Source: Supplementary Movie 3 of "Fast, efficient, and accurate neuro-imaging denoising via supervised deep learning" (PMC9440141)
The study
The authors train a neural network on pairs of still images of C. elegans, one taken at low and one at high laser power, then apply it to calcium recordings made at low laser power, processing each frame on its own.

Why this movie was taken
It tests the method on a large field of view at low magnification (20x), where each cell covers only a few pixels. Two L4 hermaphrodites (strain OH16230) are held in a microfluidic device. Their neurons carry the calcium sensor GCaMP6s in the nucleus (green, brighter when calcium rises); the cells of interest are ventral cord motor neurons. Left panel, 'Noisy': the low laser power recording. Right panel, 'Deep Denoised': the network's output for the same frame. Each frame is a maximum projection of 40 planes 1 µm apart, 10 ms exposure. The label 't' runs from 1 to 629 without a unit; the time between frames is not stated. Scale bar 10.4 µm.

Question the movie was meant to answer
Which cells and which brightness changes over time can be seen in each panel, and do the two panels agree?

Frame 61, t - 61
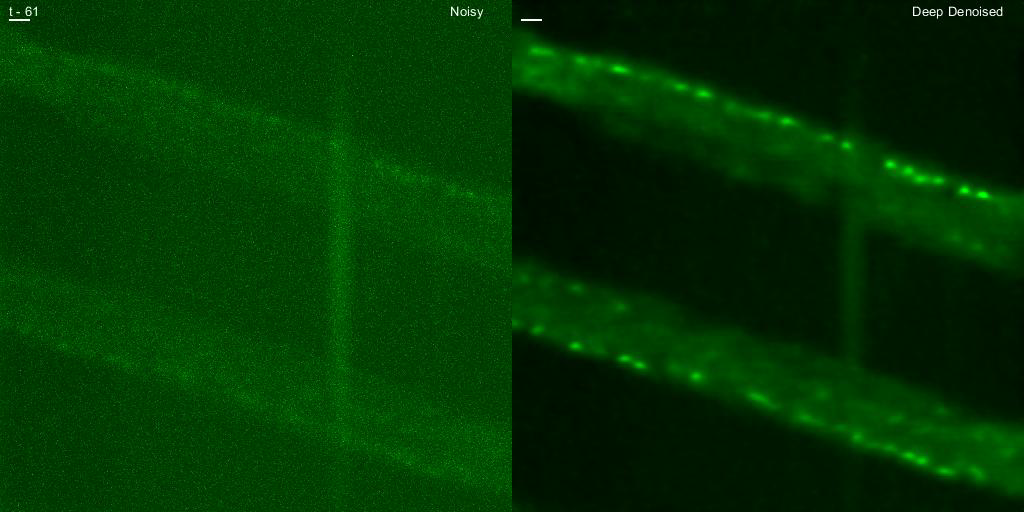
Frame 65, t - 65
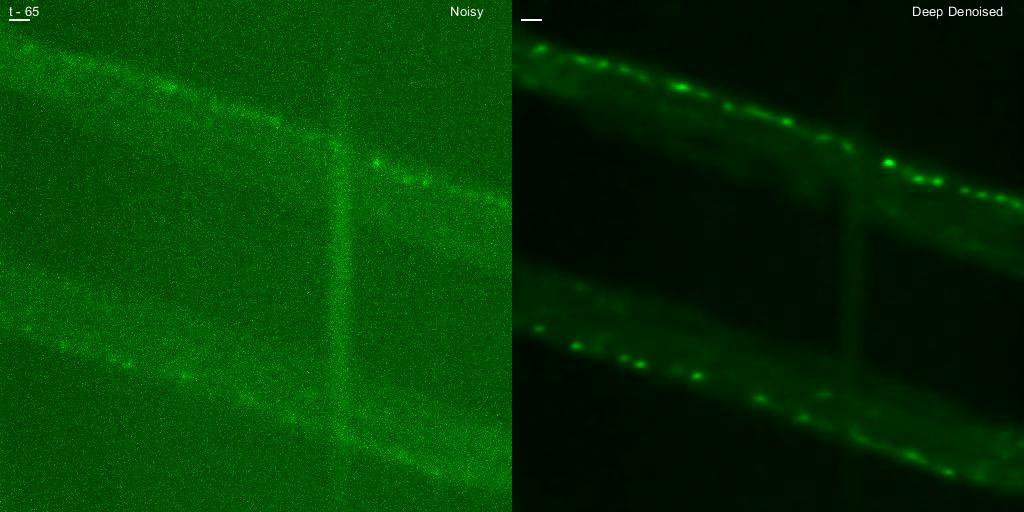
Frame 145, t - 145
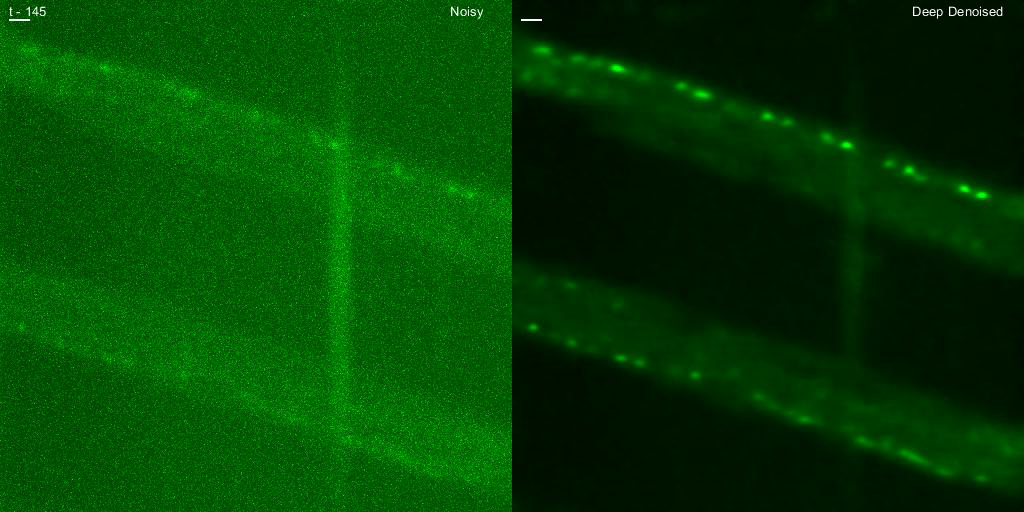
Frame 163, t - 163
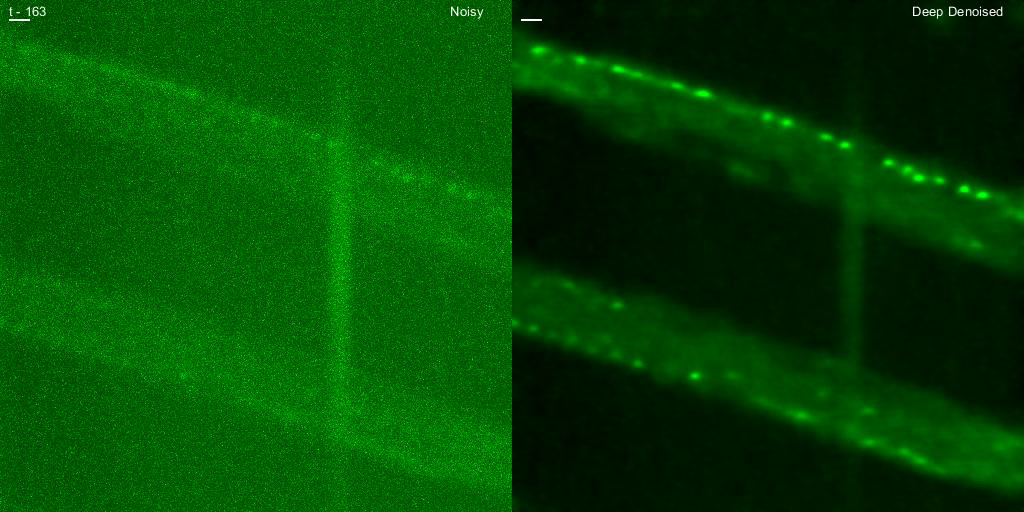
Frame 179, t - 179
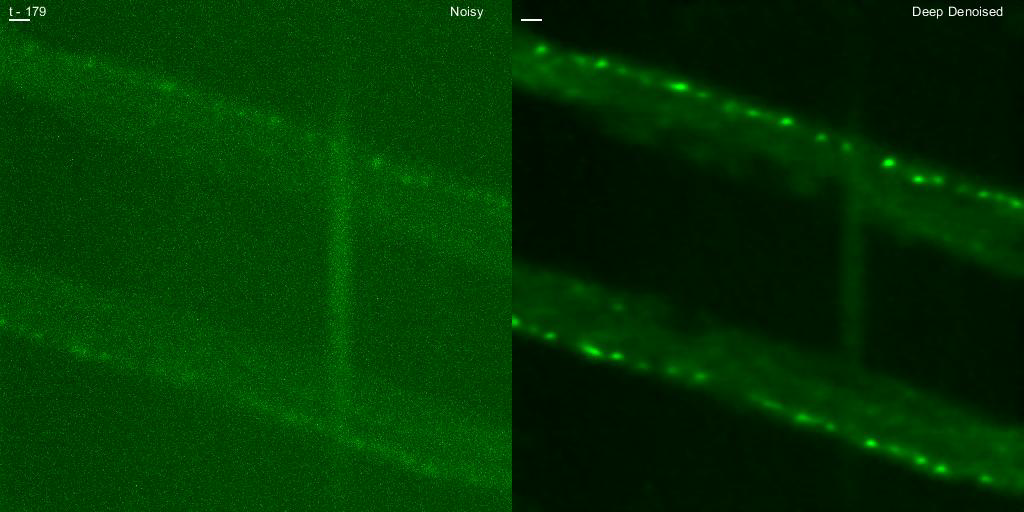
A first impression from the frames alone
Interleaved neighbouring motor neurons alternate between two recurring, long-lived activity sets in worms that cannot crawl. Frames: each cord returns several times to the same two patterns of lit nuclei. Cells a few micrometres apart trade places, the bodies do not slide, and the main swaps are visible in the raw panel. Dwell times are irregular in both worms. Knowledge: A- and B-type neurons are interspersed along the cord and are driven by opposing premotor circuits. Inference: these are backward and forward command states read out cell by cell across two animals at once. D-type cells should then include nuclei that do not follow a simple two-set rule, and such nuclei could be sought here.

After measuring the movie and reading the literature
Still worms' motor neurons flip between two states
In both of two trapped worms, most nerve-cord cells belong to one of two groups that light up in turn, on a schedule that shows no link between the worms, as would be expected from alternating 'forward' and 'backward' commands, although no cell was identified.

Three tests that the biological reading needs cannot be run here: naming the cells, seeing the premotor neurons, and silencing them. The claim is therefore in two parts.

The alternation itself is real in 2 of 2 worms. I traced light along each cord in the raw panel, where blocks of lit and dark nuclei trade places repeatedly. In the upper worm 20 of 25 sites, and in the lower 19 of 24, separate the two states in every scored bout. To avoid circularity I sorted sites on the first part of the movie and tested them on the rest: 20 of 20 and 19 of 19 strong sites kept their side, and the two sets remained opposed. Bouts of the same state repeat the same pattern along the cord. Moving the measuring points into the body removes the effect entirely, and the body neither shifts appreciably nor changes brightness between states. The worms' schedules are uncorrelated (r=-0.03, p=0.72), though so few switches cannot exclude weak coupling.

Several measurements narrow the first reader's account. The alternation begins at frame 1. Clear interleaving holds for the upper worm; in the lower worm it is confined to the left, and beyond that mainly one set switches. Its exchange between two nuclei only seven pixels apart is the least secure. Five sites per worm fit neither set, but nothing shows that these are D cells. The head movie gave no clean two-set split, and the moving-worm movie was not testable.

The likeliest cause is alternating forward and reverse commands, with B-type and A-type motor neurons as the two sets, at about 80%. Kaplan and colleagues recorded immobilised worms and found that this command signal permeates many ventral cord neurons, and earlier work links B and A cells to the two directions. Dorsal against ventral motor neurons held in a fixed bend remains a rival.

The source paper plots the pattern without discussing it. Figure 5C shows two out-of-phase groups of traces that match the upper worm, and Supplementary Figure 16 row 1 matches the lower worm, so the worm labels look swapped. By eye rows 2 and 3 show a similar pattern and row 4 is unclear. The peer-review figure repeats these traces. The text calls them 'coordinated'. From the figure's time bar, bouts last roughly 13 seconds to two minutes.

What is left as new is small: counts and bout times for two worms. The finding is a sound view of a known phenomenon, and naming the cells with this strain's colour labels would be the useful next step.

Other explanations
(a) Sliding or focus change swapping neighbours: <3%; shift between states 0.08-0.39 px after removing slow drift, equal body brightness, body control 0 sites. (b) Denoiser or display scaling: <2%; all tests are on raw pixels and the two worms in the same frames differ. Dark frames lie within 4 frames of a switch 3 of 12 times, p=0.49. (c) Shared light or stimulus: <3%; worm-to-worm r=-0.03, circular-shift p=0.72; with 9 and 7 switches weak coupling cannot be excluded, and one pair falls close together (t~245 and 247). (d) Dorsal versus ventral motor neurons held as long static bends: ~10%; near-synchrony along the cord and long bouts argue against a travelling wave, but without identities it is open. (e) One active and one quiescent state: ~4%; does not explain two sets in exchange, though the rear of the lower worm, with mainly one set switching, resembles it.

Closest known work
PMC7014571 (Kaplan et al. 2020; opened in passages): whole nervous system including ventral cord in immobilised worms (n=5); interneurons and motor neurons strongly modulated by forward/reverse command state, and the signal 'permeates many VNC neurons even in completely immobilized animals'. Same: long-lived command states in motor neurons of still worms. Differs: identified cells and head neurons seen; here two unidentified cords at 20x, with a site-by-site count. PMC6173582 (Tolstenkov et al. 2018; opened in passages): reports earlier findings that B- and A-type cells are more active in forward and backward movement, and that premotor groups inhibit each other and switch stochastically. PMC5780044 (Gao et al. 2018; abstract only): A-type oscillators under AVA control. PMC4100252 (lead from memory) is not in the open collection. Left as new: only the counts and bout times for these two worms.

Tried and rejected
Drift as cause; body-wide brightness or focus change (none); dark frames as splices (3 of 12, p=0.49); worm-to-worm synchrony (r=-0.03); a travelling front at switches (position-lag correlation changes sign between switches); two-set split in the head movie (not clean).

